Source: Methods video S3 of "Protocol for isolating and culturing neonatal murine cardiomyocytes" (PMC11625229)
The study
The authors describe how to isolate heart cells from newborn mice (postnatal day 0-1, strain C57BL/6N) by enzymatic digestion and stirring inside a cell culture incubator, and how to keep the cells in culture on gelatin-coated plastic. The basic procedure gives a mixed population of cardiomyocytes and stromal cells; enrichment for cardiomyocytes is optional, and it is not stated whether it was used here.

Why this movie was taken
It documents the behaviour of the cultured cardiomyocytes after they had been allowed to adhere for two days. No drug or genetic treatment is mentioned. The cells were stained with TMRE, a fluorescent mitochondrial dye; the single colour shown, green, is presumably this dye. Single panel, 19 frames, no clock. Time-lapse imaging lasted 16 h; the frame interval is not stated, and it is not certain that the clip covers the whole period. A white circle, drawn by the authors, marks a cardiomyocyte of interest. Scale bar 50 µm.

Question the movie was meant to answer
What does the circled cardiomyocyte do over the imaging period?

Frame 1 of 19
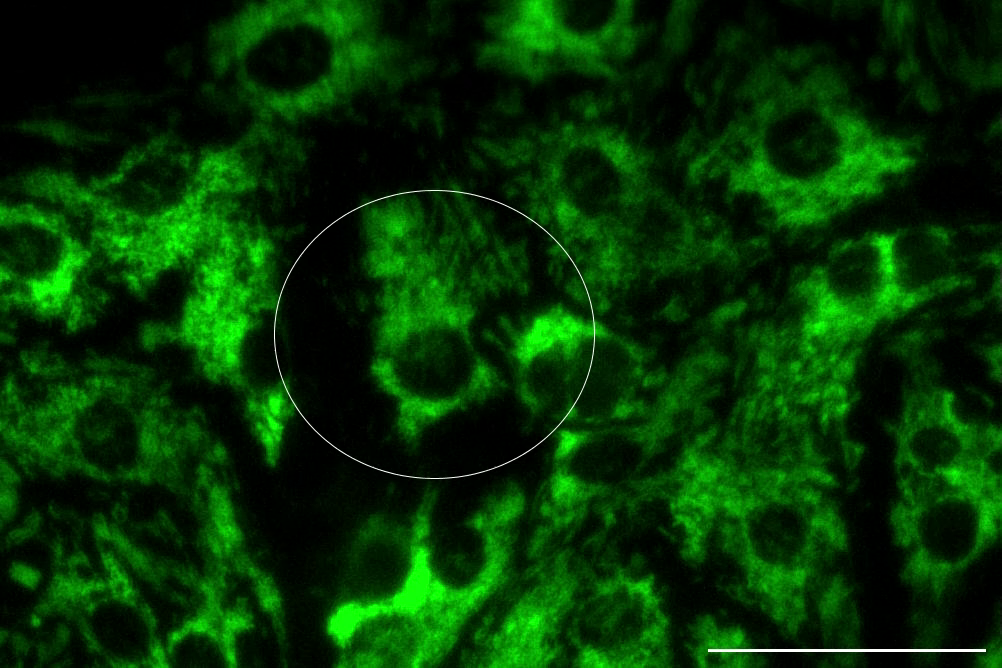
These are heart cells from newborn mice, two days after plating, living as a patchy, crowded layer on gelatin. Cardiomyocytes pack their cytoplasm with mitochondria, whose respiration supplies ATP for beating, ion pumping and growth. TMRE is a positively charged dye that gathers in mitochondria in proportion to their membrane potential, so it reports both where energized mitochondria lie and, roughly, how polarized they are. One day after birth nearly all mouse cardiomyocytes have one nucleus and can still divide; by about day 8–9 most are binucleate and have lost that ability (PMC4467976). The movie can therefore test whether the circled cell divides, moves, changes shape or loses mitochondrial potential.

At present the circled cell looks alive and in interphase: its mitochondria hold TMRE and wrap around one oval, dye-excluding nucleus, about 15 by 11 µm. They also extend as a broad, thread-streaked sheet to one side, while the other side has few mitochondria and borders a gap in the layer, so the cell appears spread and asymmetric. A second, brighter cell lies against it within the circle. Neighbours differ in TMRE brightness, which may reflect mitochondrial density or cell thickness as much as potential. Stromal cells are probably present too, and TMRE alone cannot distinguish them.

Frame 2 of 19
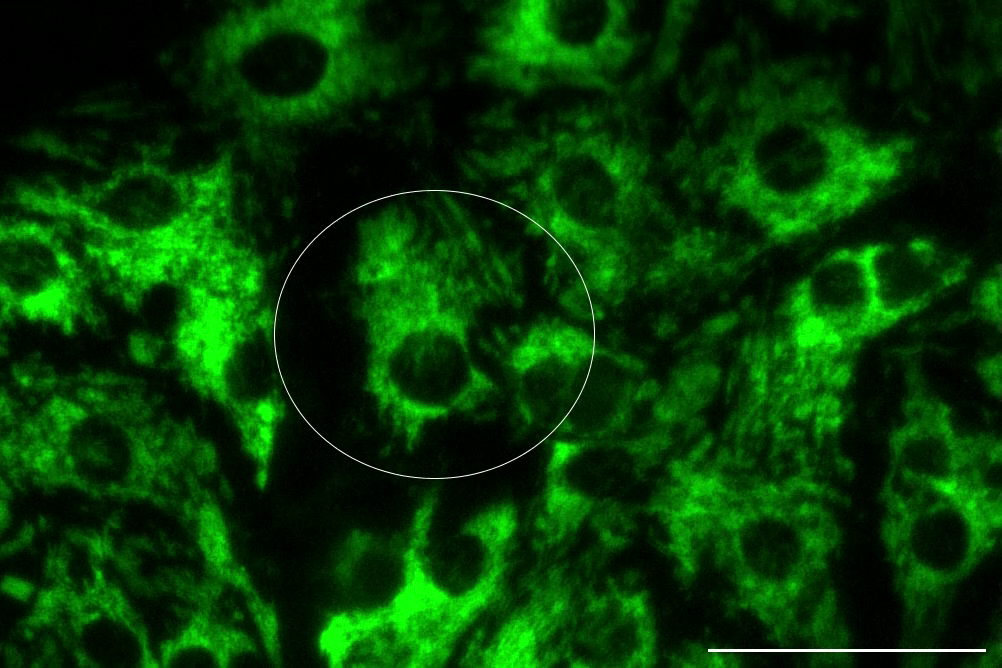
The circled cardiomyocyte remains in interphase and energized. Its mitochondria still enclose one intact, dye-excluding nucleus, without the rounding or the invasion of the nuclear space by mitochondria that would suggest entry into mitosis. In the sheet beyond the nucleus, mitochondria now show more clearly as roughly parallel threads. They probably lie between bundles of contractile filaments, as they do in other cardiomyocytes, although a small focus change could also sharpen them.

Around it, nuclei and their mitochondria have shifted together by up to a few micrometres, unevenly across the layer. Contraction, slow crawling or stage drift could each contribute, so the tapered neighbour's apparent advance into the gap is not yet convincing migration. That neighbour's mitochondria hold somewhat more TMRE signal, but dye loading, cell thickness and focus can also change brightness, so a rise in membrane potential is not established. No cell visibly loses its mitochondrial signal abruptly, which argues against acute collapse so far.

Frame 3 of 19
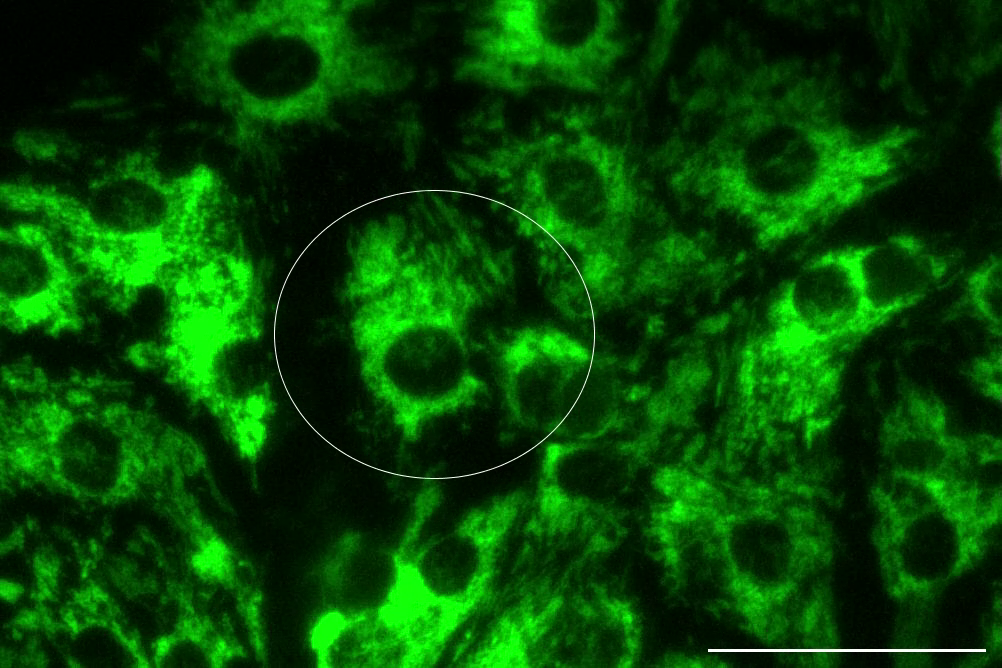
The circled cardiomyocyte is still in interphase and keeps its mitochondria polarized. TMRE-loaded mitochondria form an unbroken ring around its single nucleus, and the threaded sheet beyond keeps its layout. The ring and sheet look somewhat brighter, but many neighbours brighten too. Continued dye uptake or a small focus change is therefore more likely than a rise in membrane potential specific to this cell.

The clearest change is in the tapered neighbour across the gap. The mitochondria in its tip have drawn back about 4–5 µm toward the nucleus and packed into a blunt cluster, leaving a faint thread along the former tip. This weakens the earlier suggestion that the cell was advancing into the gap. The process is probably thinning or retracting through actomyosin pull, though mitochondria could also have moved back along microtubules inside an unchanged process, since TMRE does not mark the cell edge. In another process nearby, mitochondria have gathered into a compact, bright cluster, so their distribution is being remodelled while they stay energized.

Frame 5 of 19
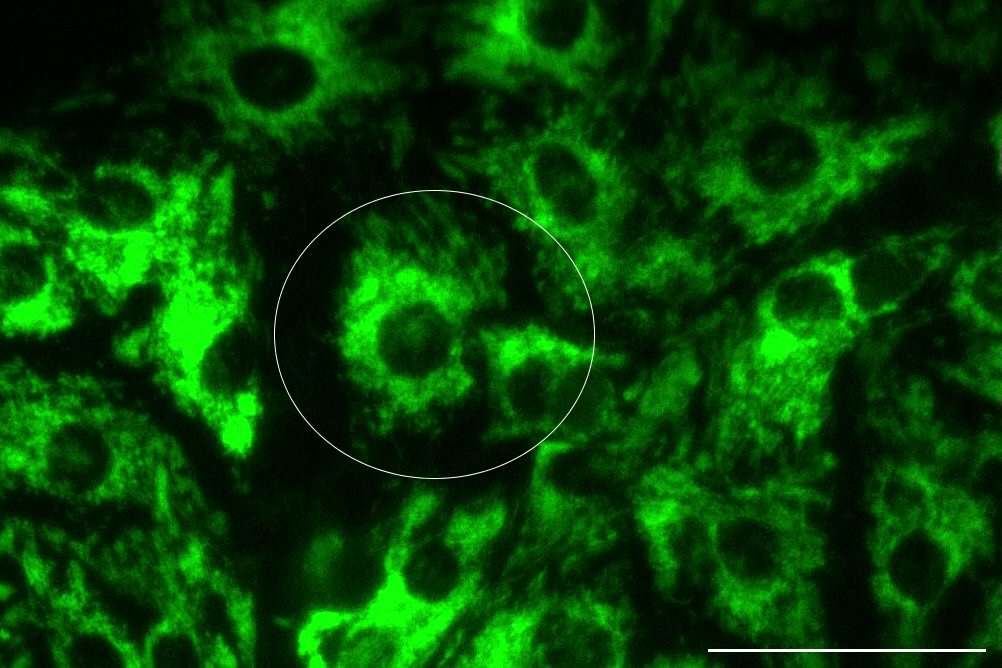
The circled cardiomyocyte is reorganizing around its nucleus. The nucleus has moved about 4 µm toward the threaded sheet, more than the general sideways shift of the layer explains, and has gone from oval to nearly round. Its TMRE-loaded mitochondria, still polarized, now form a thicker, more even collar, while the far sheet has dimmed relative to the collar. Microtubule motors and actomyosin tension probably drive this recentring. Rounding with a softer nuclear border and faint central haze could also be an early approach to mitosis, with the cell thickening and mitochondria lying over the nucleus. A focus change could soften the border too, and no nuclear breakdown or division is visible, so ordinary nuclear repositioning remains possible.

Across the gap, the tapered neighbour first sent mitochondria back out along its thread by about 4 µm, then drew them in again and packed them into a bead, with the thread nearly gone. Its mitochondria therefore move in and out of the tip rather than simply retracting. The compact cluster in the other process has mostly dispersed, so that gathering was transient.

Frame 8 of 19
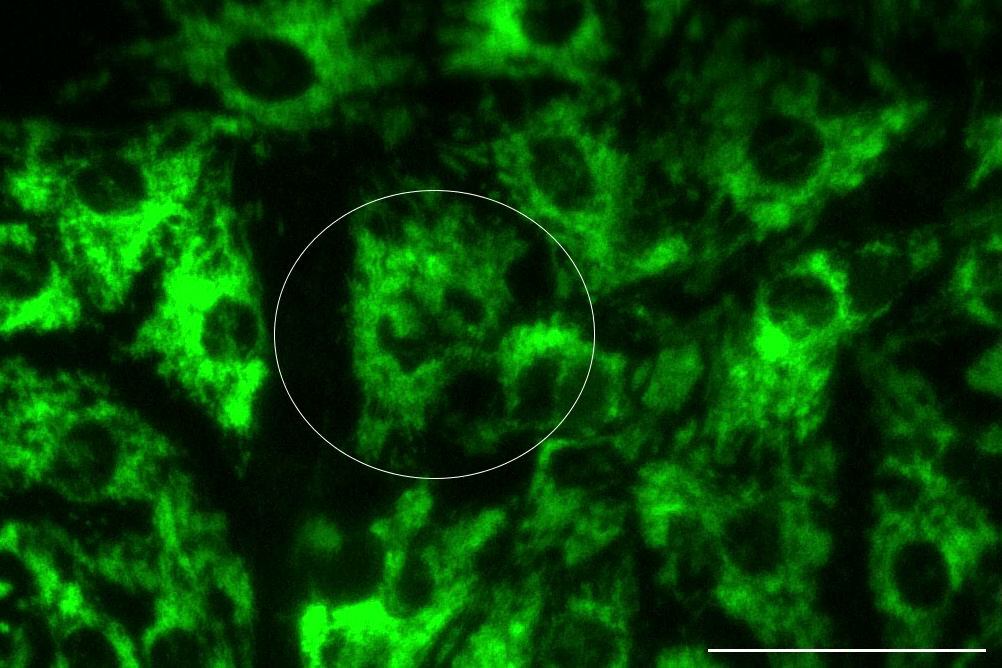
The circled cardiomyocyte now appears to have entered mitosis and separated its nuclear material. Its round nucleus first lost its smooth border, leaving an irregular dye-poor area that mitochondria pushed into, as expected after nuclear envelope breakdown. Two smaller dark areas, roughly 12 µm apart, now lie with TMRE-loaded mitochondria between them. They are probably chromosome sets or re-forming daughter nuclei pulled apart by a spindle, although without a DNA stain a lobed or fragmented nucleus is not excluded.

The perinuclear collar dispersed into a more even mitochondrial field as the nucleus broke down, then became patchier. The mitochondria still hold dye, so the cell stays energized, which argues against death. It also remains spread rather than rounding into a ball, and no clear furrow yet runs between the two areas, so either two daughters or one binucleate cell could follow.

Across the gap, the tapered neighbour's mitochondria re-extended into its tip and then withdrew again. Its nucleus has also moved about 4–5 µm away from the tip, more than the layer around it shifted, so the cell body itself is probably drawing back.

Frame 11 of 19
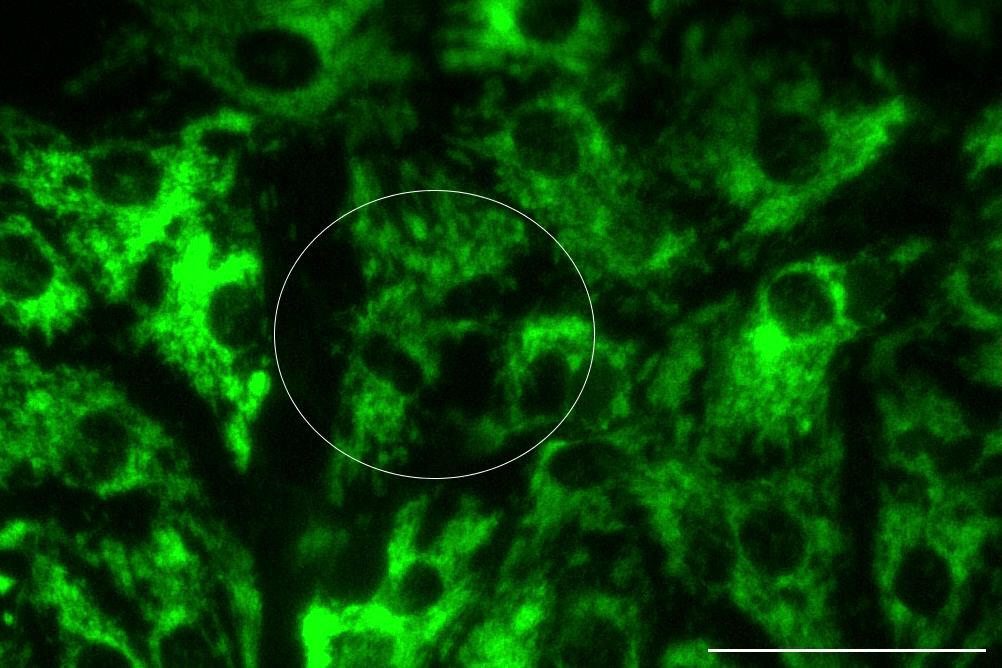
The circled cardiomyocyte is completing nuclear division and beginning to build two daughter nuclei, and its cytoplasm is being indented between them. The two dye-excluding areas have moved from roughly 12 to about 19 µm apart. The one nearer the gap has changed from an irregular, lobed shape into a smooth oval lying roughly across the line of separation. This fits chromosome sets drawn apart in anaphase, then enclosed by new nuclear envelope, and makes the earlier alternative of a lobed or fragmented nucleus less likely.

The mitochondria clumped coarsely as the sets parted and are becoming finer again. On the side facing the bright neighbour, a dark cleft has pushed in between the two nuclei and roughly doubled in area, narrowing the mitochondrial bridge on the gap side from about 17 to 14 µm. Its place, across the line of separation, and its timing, just after anaphase, fit a cleavage furrow working mainly from one side. TMRE does not show the membrane, however, so mitochondria clearing out of the midzone could look similar, and cytokinesis is unproven. Retained dye shows that mitochondria stay polarized during division.

The tapered neighbour pushed mitochondria far out into its tip and then drew them partly back.

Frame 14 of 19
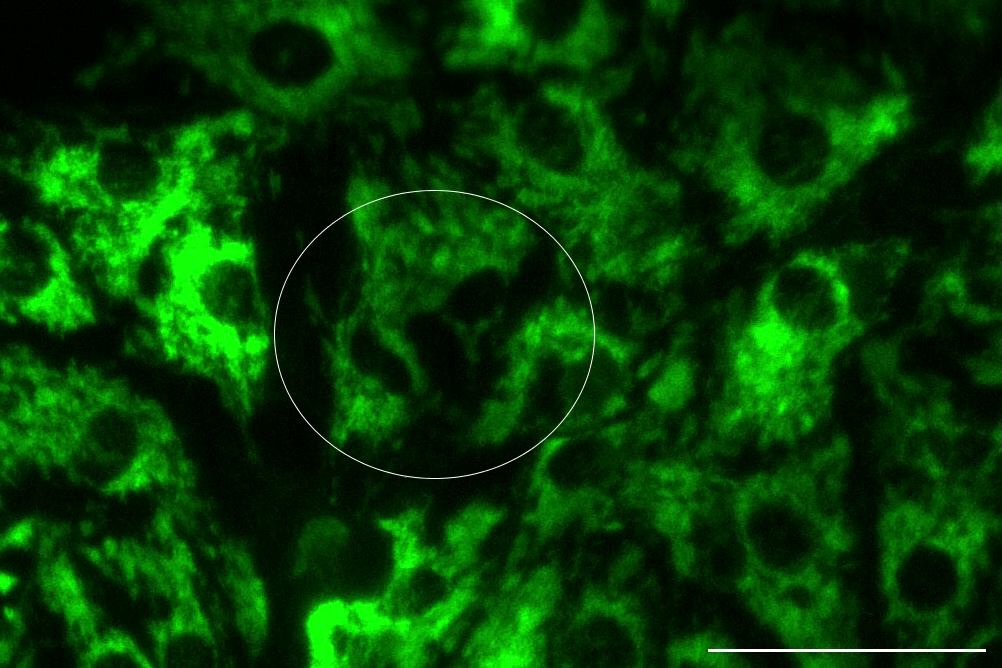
The circled cardiomyocyte has moved into mitotic exit and is rebuilding its interphase layout around two nuclei. The area farther from the gap, blurred before, is now a smooth, sharply dye-free oval like its partner, as expected when a new nuclear envelope encloses the chromosomes and excludes mitochondria. The nuclei are now about 20–22 µm apart, so the main separation is over.

The dark cleft on the bright neighbour's side has deepened and now reaches past the midline between the nuclei, leaving a mitochondrial bridge about 12 µm wide at its narrowest along the gap side. Each nucleus has its own rim of TMRE-loaded mitochondria facing the cleft, as two daughter territories would. This resembles a one-sided cleavage furrow, but the cleft could also be mitochondria-poor cytoplasm. The connection persists, so cytokinesis remains unproven. The bright neighbour has meanwhile gathered its mitochondria into a continuous band along its side of the cleft. Faint mitochondrial threads reach toward the gap near the closer nucleus, suggesting that this end is respreading.

The tapered neighbour's mitochondria have withdrawn from its tip again, leaving a thin thread, and its nucleus has moved away from the tip too. The cell body is therefore withdrawing, not just its mitochondria, which stay polarized.

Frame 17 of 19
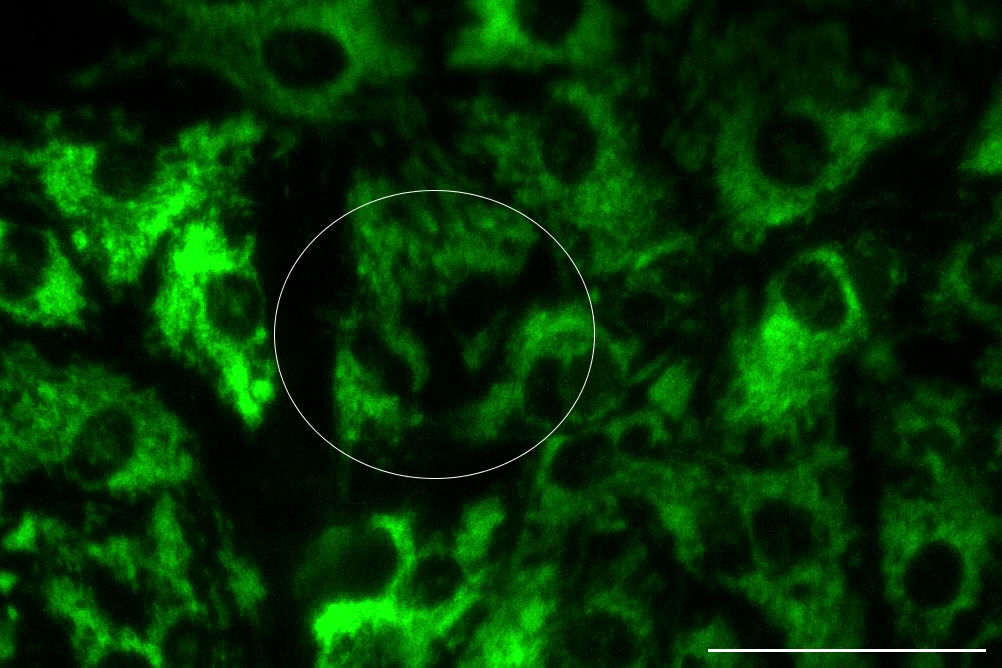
The circled cardiomyocyte stays in post-mitotic reorganization, with nuclear division finished but separation into two cells unresolved. Its two nuclear areas remain about 20 µm apart. The one nearer the gap keeps a clear mitochondrial border. The other has lost much of the rim on its cleft side, where the mitochondria have drawn into a short strand hanging into the cleft, so its dark outline now merges with the cleft. The TMRE-labelled bridge has thinned to roughly 6–11 µm, leaving mainly a narrow strip from the threaded sheet past the gap-side nucleus, while the cleft itself has stopped advancing. That would fit a furrow that tightened and then slowed, but mitochondria moving away from the midzone would look the same, so a binucleate cell is still possible.

Mitochondria in the sheet keep the oblique, near-parallel rows that returned after anaphase, perhaps as contractile filaments realign; in dividing rat cardiomyocytes sarcomeres reassemble from the cell margin in late telophase (PMC4467976). The whole field and its background dim together here, so the slight loss of signal is not depolarization of this cell. The faint threads toward the gap have shortened, so respreading there was not sustained, although a thin extension at the gap-side nucleus's end persists.

The tapered neighbour quickly refilled its tip with densely packed mitochondria, about 10 µm farther out, then held them there while its nucleus moved slightly back toward the tip.

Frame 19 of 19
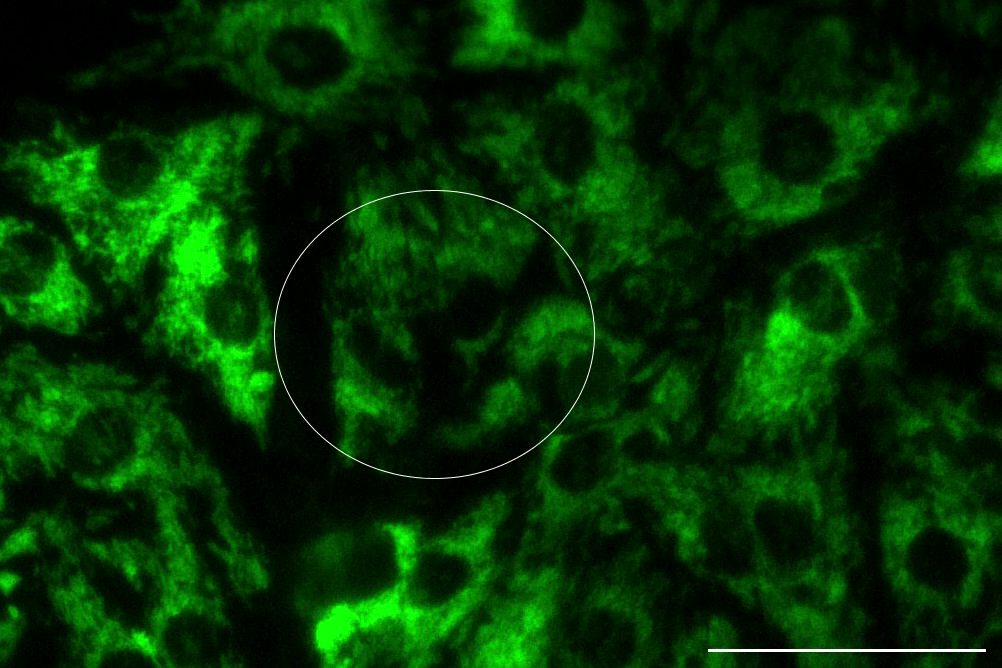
The circled cardiomyocyte ends the movie with two interphase-like nuclei and no proven split into two cells. The nuclei stay about 20 µm apart, and the one farther from the gap again has a mitochondrial rim on its cleft side, so it stands out as a separate dark oval. The TMRE-loaded strip from the threaded sheet past the gap-side nucleus has not parted and is slightly broader, about 10–12 µm, and finer-grained, which weakens the idea of a steadily tightening furrow. The dark cleft has not closed back up either, as it should if a furrow were fully regressing. Both outcomes therefore remain open. In rats, binucleating cardiomyocytes also form a contractile ring and a midbody, then fail at abscission (PMC5567176), so even a true furrow would not settle the matter. Mitochondria have also filled the base of the thin extension beside the gap, so that end is probably respreading. Retained dye shows that the cell stayed energized throughout.

The tapered neighbour's tip mitochondria have loosened from a dense cluster into a network whose faint front reaches about 2–3 µm farther, consistent with slight renewed extension.

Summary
Neonatal cardiomyocytes depend on dense, respiring mitochondria, and TMRE accumulates there according to membrane potential. The dye also outlines nuclei, which exclude mitochondria, so it indirectly reveals mitosis. The movie has no clock. If its 19 frames span the full 16 h, they are about 53 min apart, and the times here assume that.

The circled cardiomyocyte began in interphase, with one oval nucleus inside a mitochondrial collar (frames 1–3, 0–1.8 h). Its nucleus recentred and rounded by frame 5 (3.6 h). At frame 6 (4.4 h) the nuclear border broke up and mitochondria entered the nuclear region, and by frame 8 (6.2 h) two smaller dye-poor areas lay about 12 µm apart. These were about 19 µm apart by frame 11 (8.9 h), and both had smooth, nucleus-like outlines by frame 12 (9.8 h). A dark cleft opened between them from the side of the bright neighbour, mainly over frames 8–11, and stopped advancing by about frame 15 (12.4 h). The nuclei remained about 20 µm apart at frame 19 (16 h), with the cleft still open and a mitochondrial connection on the gap side. Mitochondria retained dye throughout, so the cell stayed energized. Meanwhile, a tapered neighbour repeatedly withdrew and re-extended its tip mitochondria while its nucleus drew back and then moved slightly forward.

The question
The circled cardiomyocyte most likely undergoes mitosis, going from one nucleus to two while remaining attached, spread and energized. Frames 1–3 show the single nucleus, frame 6 its breakdown, frame 8 its replacement by two areas, frame 11 their separation, and frames 12–19 the two-nucleus result. Nuclear division is well supported, although no DNA stain confirms it. This agrees with the authors, who cite this video as evidence of "duplication events".

Whether the cell splits is only partly answered. A deep cleft across the line of separation, opening just after anaphase and not closing again, fits furrowing. The unbroken mitochondrial connection fits an incomplete split or a binucleate cell. TMRE marks neither membrane nor midbody, and overlapping daughters could mimic a connection. In rats, binucleating cardiomyocytes also form a contractile ring and then fail at abscission (PMC5567176), so the movie does not favour either outcome.

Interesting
First, the cardiomyocyte never visibly rounds into a ball during mitosis, unlike human stem-cell-derived cardiomyocytes, which roll up (PMC8880351). Residual contractile structures or strong adhesion might hold it flat. Confidence is moderate, because brief rounding could fall between frames. Faster imaging with labelled chromosomes, actin and sarcomeres would test this.

Second, the cleft comes from one side, and the mitochondrial bridge on the other narrows from about 17 µm to roughly 10 µm without parting. This could be an asymmetric furrow, a stalled furrow, or simple organelle clearance. Confidence is high for the clearance and moderate for a furrow. A membrane marker would test for a furrow. Anillin position relative to Aurora B would help predict abscission, since Aurora B at the midbody alone does not (PMC5567176). Dye transfer between the halves would then help, with gap junctions blocked so that coupled daughters are not mistaken for one cell.

Third, the tapered neighbour's tip mitochondria shuttle back and forth while staying polarized, and its nucleus withdraws about 11 µm from the tip between frames 5 and 14. The cell body therefore probably moves as a whole, but the mitochondria also shift relative to the nucleus, so transport within the process may add to it. Confidence is high for both movements and low for their cause. Membrane labelling, with separate microtubule and myosin inhibition, would distinguish these.

